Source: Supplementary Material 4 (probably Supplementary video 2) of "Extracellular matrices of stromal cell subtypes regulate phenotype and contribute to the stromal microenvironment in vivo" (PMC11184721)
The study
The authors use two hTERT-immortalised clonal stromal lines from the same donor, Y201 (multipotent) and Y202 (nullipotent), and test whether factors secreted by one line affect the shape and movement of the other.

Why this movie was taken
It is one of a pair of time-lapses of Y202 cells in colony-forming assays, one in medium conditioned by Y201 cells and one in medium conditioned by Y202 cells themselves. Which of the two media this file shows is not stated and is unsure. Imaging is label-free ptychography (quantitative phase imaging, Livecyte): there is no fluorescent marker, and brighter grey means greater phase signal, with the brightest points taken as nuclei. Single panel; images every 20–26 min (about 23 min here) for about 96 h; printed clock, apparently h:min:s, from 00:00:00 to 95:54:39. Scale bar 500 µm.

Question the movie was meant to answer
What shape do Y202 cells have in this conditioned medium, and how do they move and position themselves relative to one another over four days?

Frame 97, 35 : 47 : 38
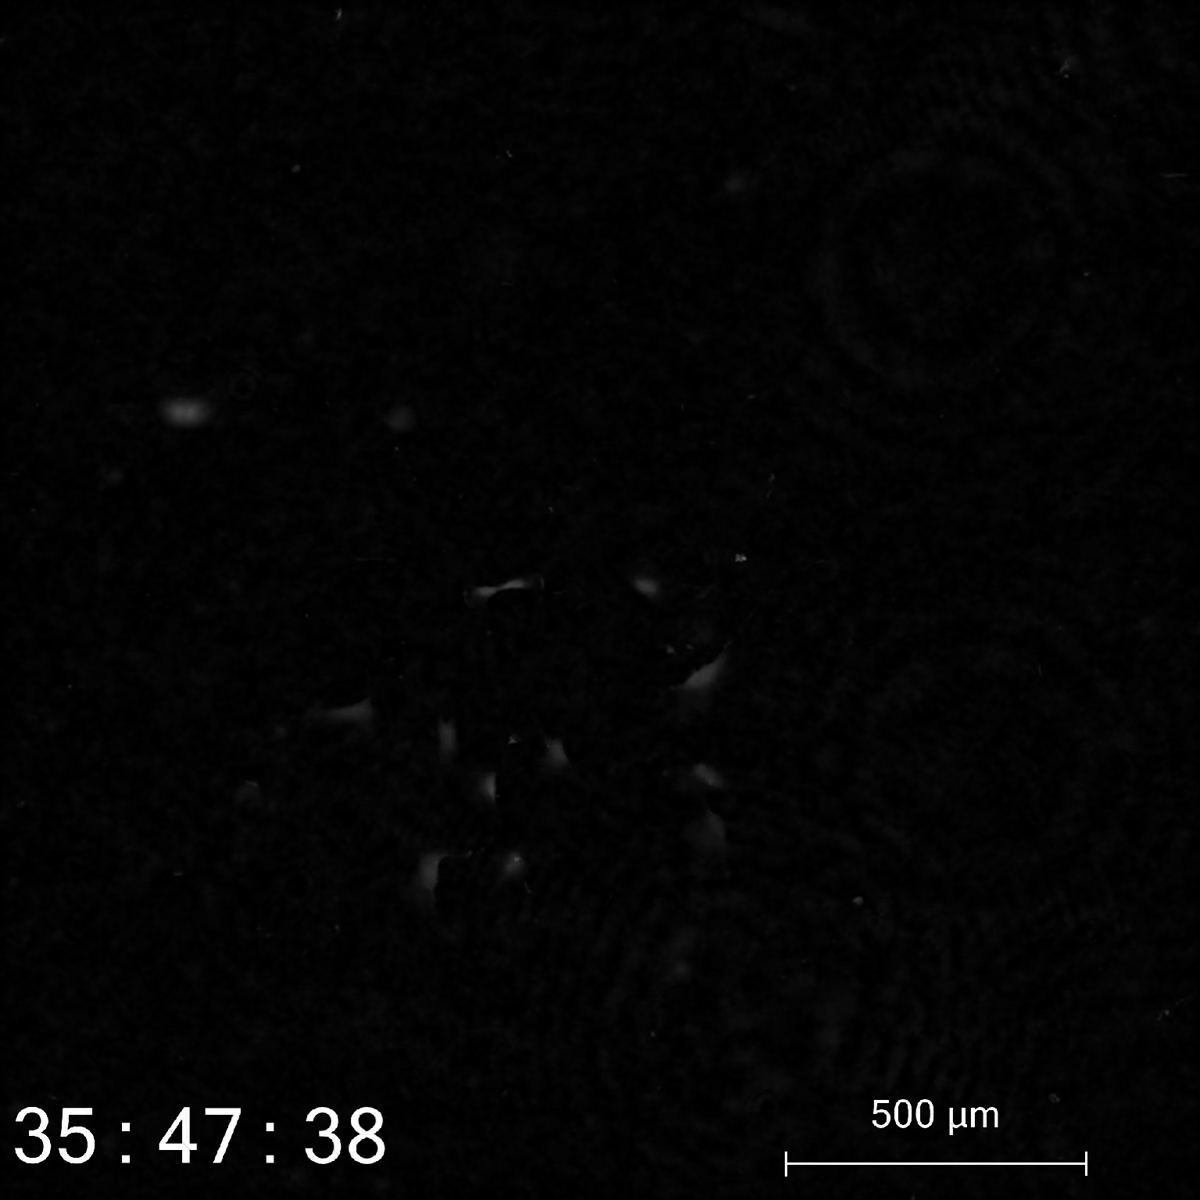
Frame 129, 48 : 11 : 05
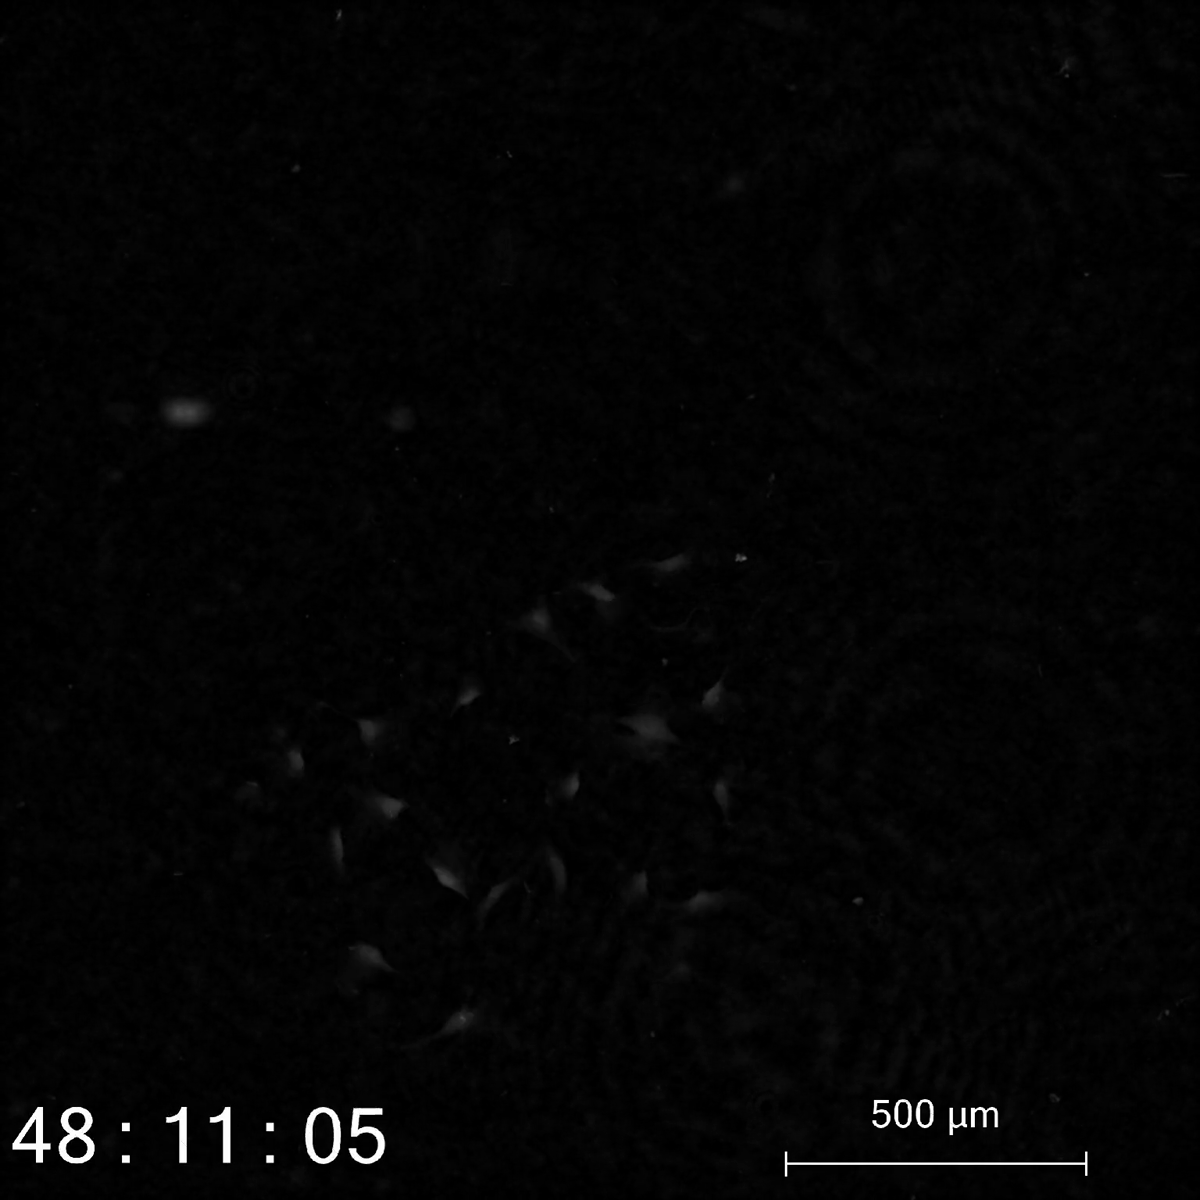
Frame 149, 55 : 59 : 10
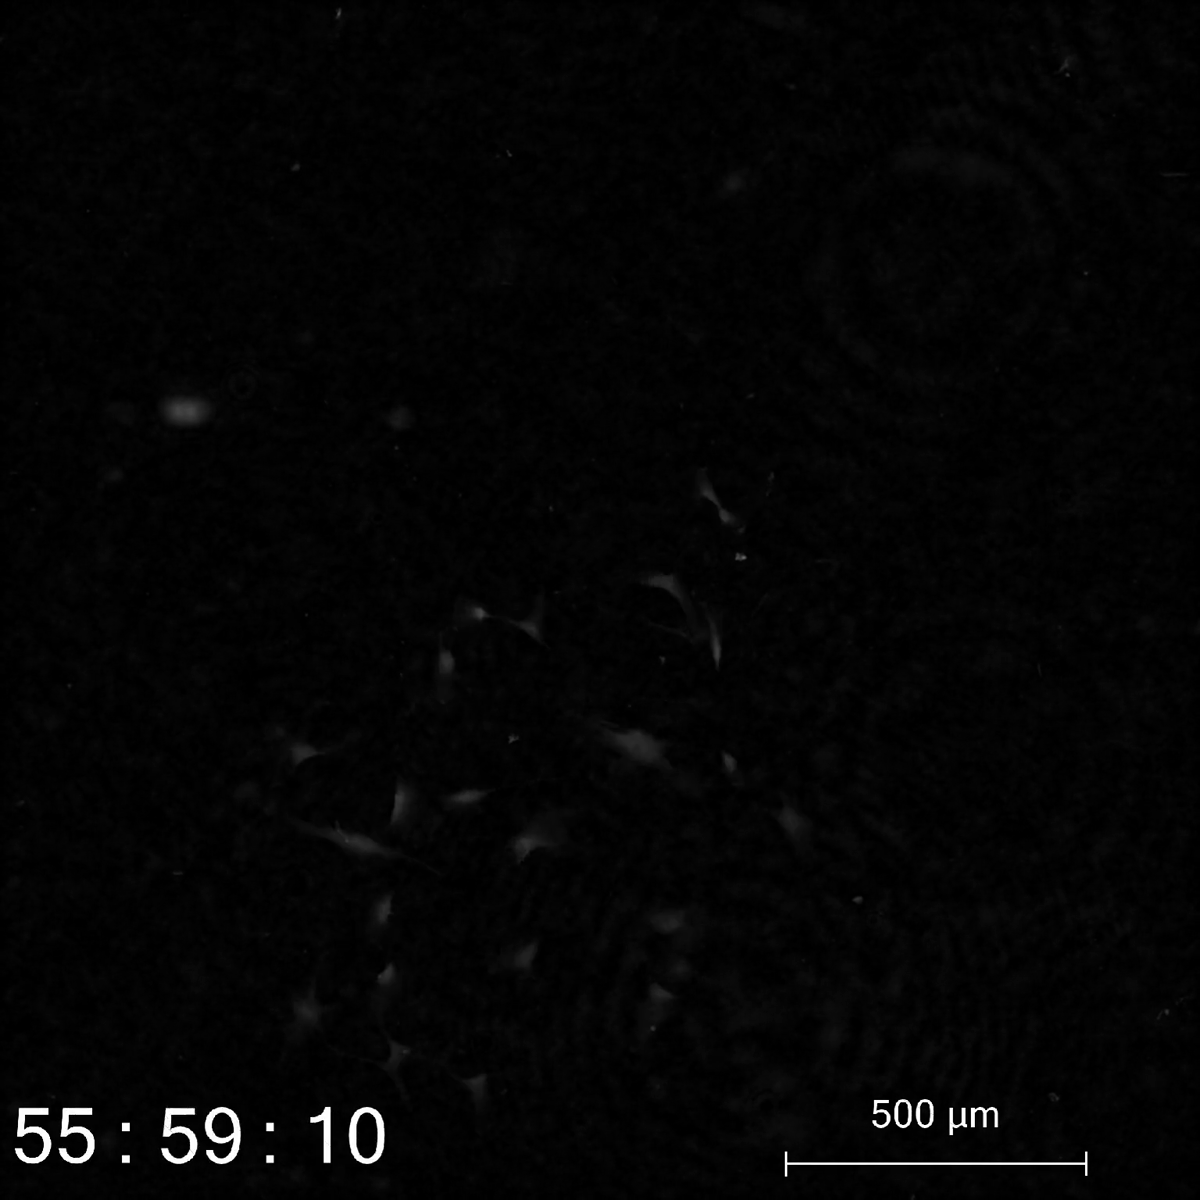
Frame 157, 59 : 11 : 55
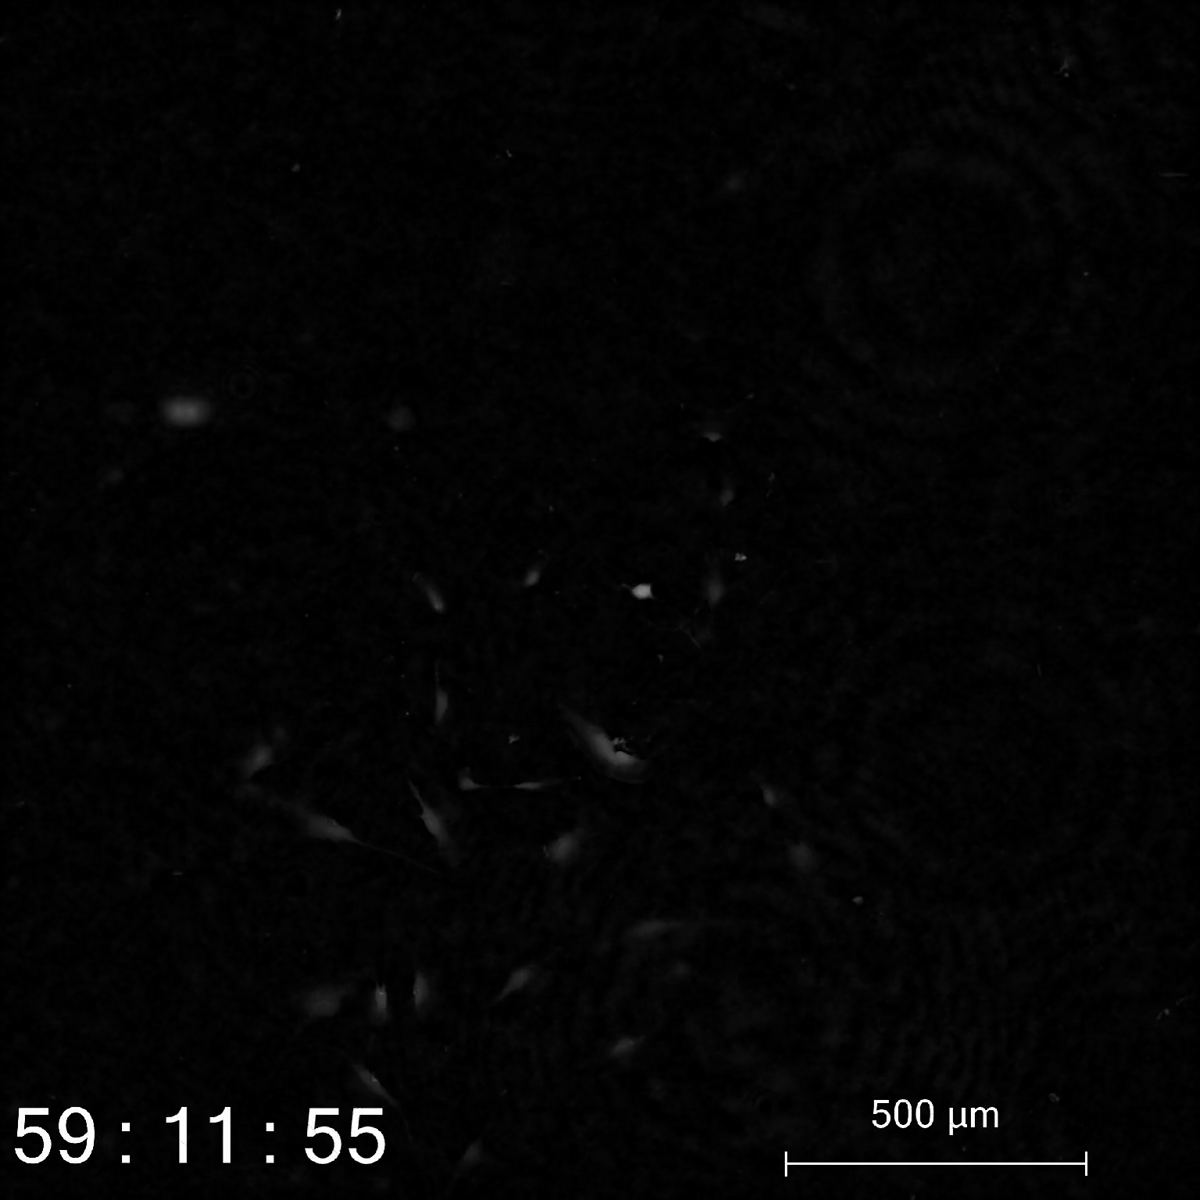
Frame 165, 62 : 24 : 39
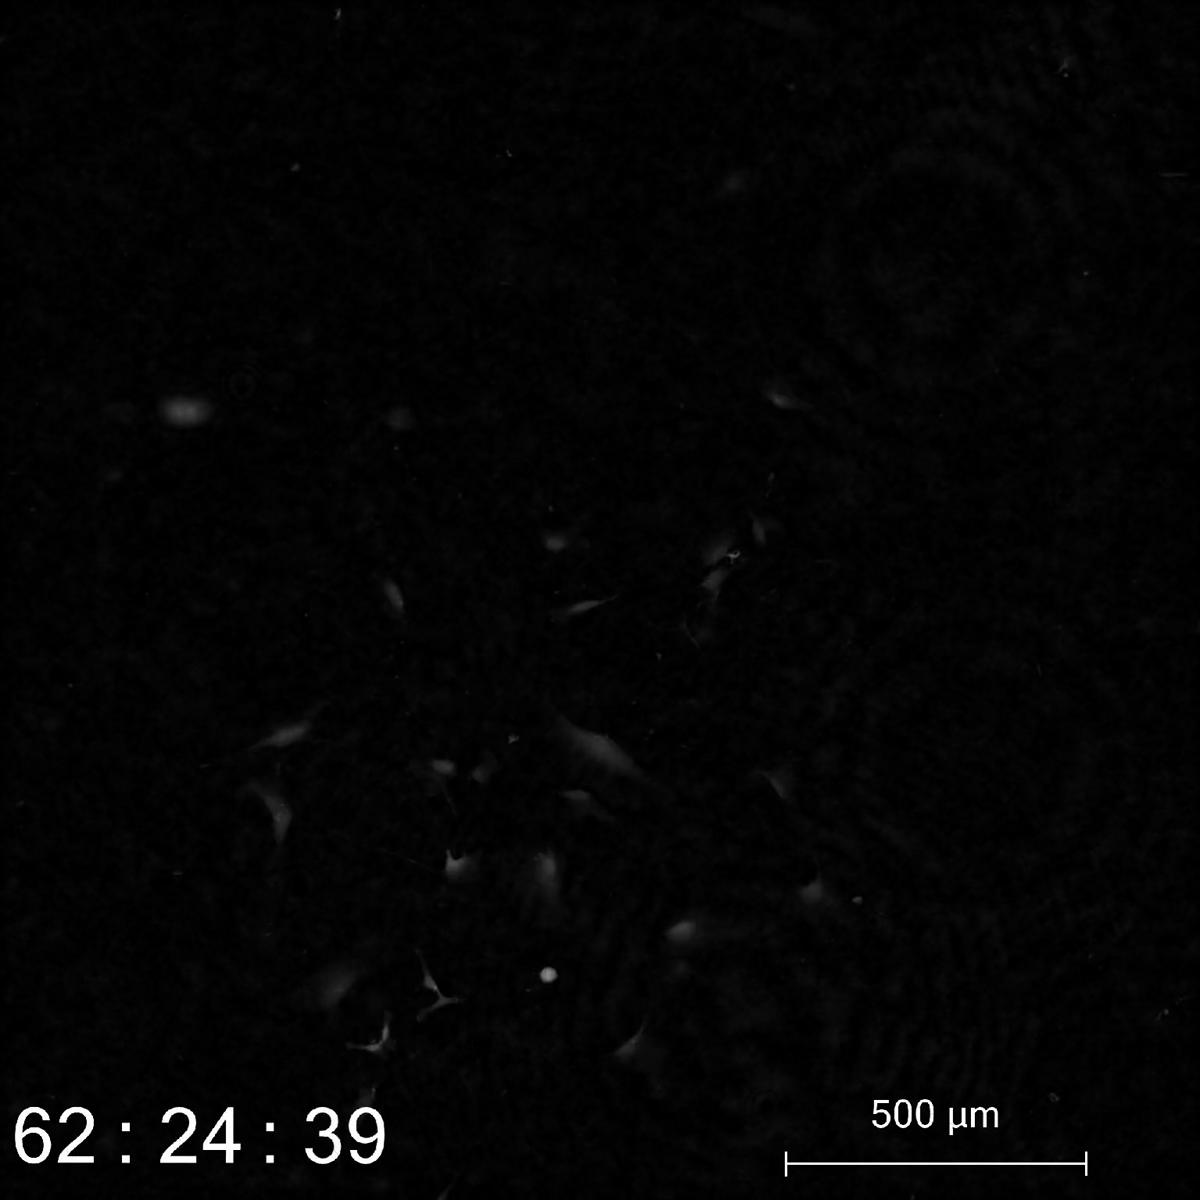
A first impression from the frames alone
One founder rounds twice about 23 h apart without dividing, then stays single and nearly still to the end. Seen: a dense sphere near 33:57 and again near 57:21-58:17. Each time it respreads as one body keeping roughly 85-90% of its rounded phase signal (notes). At the second rounding it carries about three times the signal of cells then dividing nearby, and no later rounding is seen over about 38 h. Known: failed cytokinesis gives binucleate or tetraploid cells, and many later arrest. Inference: mass growth continues through a cell-cycle interval without division, ending in a large, non-motile, possibly senescent cell inside a proliferating clonal colony. Non-mitotic rounding is not excluded because nuclei are unseen.

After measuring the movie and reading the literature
One stromal cell twice rounds without dividing
In one growing colony of human bone-marrow stromal cells, one cell rounds up as if to divide twice, 23 hours apart, and both times flattens again as a single cell, ending as a very large, almost stationary cell; whether it truly attempted mitosis could not be tested because nuclei are not visible.

One cell in one colony rounded twice and did not divide either time. What it tried to do is not tested: nuclei are invisible in this label-free movie, and raw dry mass is not available.

Its history is unbroken. It stays flat for 33.5 h, becomes a bright sphere at 33:57-34:25, and is one crescent-shaped cell by the next image. At 57:21, 23.4 h after the first, it rounds again and respreads as one broad cell. No third rounding is seen in the last 37 h.

The comparison is clear. Of 33 true bright roundings in this movie, the founder's two are the only ones with no sign of splitting; in the other movie 0 of 35 fail to split. One image after rounding, 25 of 31 measured events show two intensity peaks and the founder's two show one. It reads two once, at f157, where a bright rim and debris lie on the cell, then one again. Saturation and duplicate frames do not explain it.

Several measurements limit the reading. Retained signal proves nothing, because joined daughters keep as much. The second rounding carries 3.2-4.6 times the signal of two cells dividing then, but cells of 51.7k here and 55.0k in the other movie divided normally. Signal grew 29% between roundings, not twofold, then stayed flat. The cell moves about a tenth as far as others, but was already the slowest before its first rounding. After f192 only 3 bright roundings were detected in the whole colony, so the lack of a third rounding is weak evidence of arrest.

A second cell forms two unequal lobes at f82; the smaller becomes a tail of the larger and one cell remains. About 14 h after that rounding it rounds again and divides in two. This looks like regressed cleavage. It supports failed division in this colony and speaks against failure always ending division.

Two failed mitoses in the founder are therefore likely (about 70%); lasting arrest (40%) and senescence (15%) are not shown. Non-mitotic rounding remains at about 25%.

The passages read in the paper do not mention failed division. Fig. 2G 'Y201-CM' matches this movie's last frame, so the medium is very probably Y201-conditioned; no effect of medium can be claimed from one colony each. Cytokinesis failure in human fibroblasts, also in controls, is known (PMC4562906). What is left is a repeat failure in one cell of a clonal stromal colony: a new case of a known kind, which a nuclear reporter would decide.

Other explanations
Mitotic slippage rather than failed cleavage (a part of the 70%, about 15%). For: no furrow seen. Against: roundings lasted about 1 h and 1.5-2 h, not a long arrest.
Non-mitotic rounding (stress, transient detachment), about 25%. For: no chromatin marker, only 29% growth, fragments at f157. Against: neighbours in the same frames stay flat; all other 31 true roundings here and all 35 in the other movie show splitting.
Hidden daughter, under 3%: one body, no extra cell; the single two-peak reading at f157 reverts.
Track swap, under 3%: unbroken isolated track.
Fusion making the cell large, under 5%: none seen on the track.
Saturation or duplicate frames: excluded (peaks 224 and 245).
Effect of Y201-conditioned medium: cannot be tested, one colony per medium.
For the second cell: a thin retraction tail mistaken for a lobe. Not excluded, but f82-83 show two bright bodies and only one cell came out of five-to-five local bookkeeping by eye.

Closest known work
Nearest, PMC4562906 (opened, keyword passages): primary human fibroblasts filmed for days with GFP-lamin A; binucleation by cytokinesis failure after a mitosis of normal duration, at comparable frequency in control cells; slippage after long arrest gives multinucleate, arrested cells. Same: failed division leaving one large cell. Differs: Ras model, nuclear label. Left as new: two failures in a row in one cell of a clonal stromal colony, and a sibling that apparently regressed and then divided; neither appeared in the passages read.
PMC10320956 (opened, keyword passages): mouse marrow large multinucleated cells filmed budding, bursting, fusing and forming colonies. Differs: mouse, origin by failed division not shown there.
Abstracts only: PMC3343085, telomere dysfunction causes cytokinesis failure and polyploidy; PMC4751386, incomplete cytokinesis in osteoclast precursors; PMC9957731, karyokinesis without cytokinesis in cancer giant cells.

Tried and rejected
Signal retention as proof of no division: rejected, joined pairs keep as much. Immobility as a result of failed division: rejected, slow from the start. 'Three times normal' as proof of polyploidy: weakened by 51.7k and 55.0k cells that divided, although the 51.7k cell had itself apparently failed to separate before. Stepwise growth: came out as 29% gain, then flat. No late rounding as proof of arrest: weakened, only 3 bright roundings detected in the colony after f192. Main event 26 as another failure: elongated cell, not a rounding. Repeat in the other movie: 0 of 35.

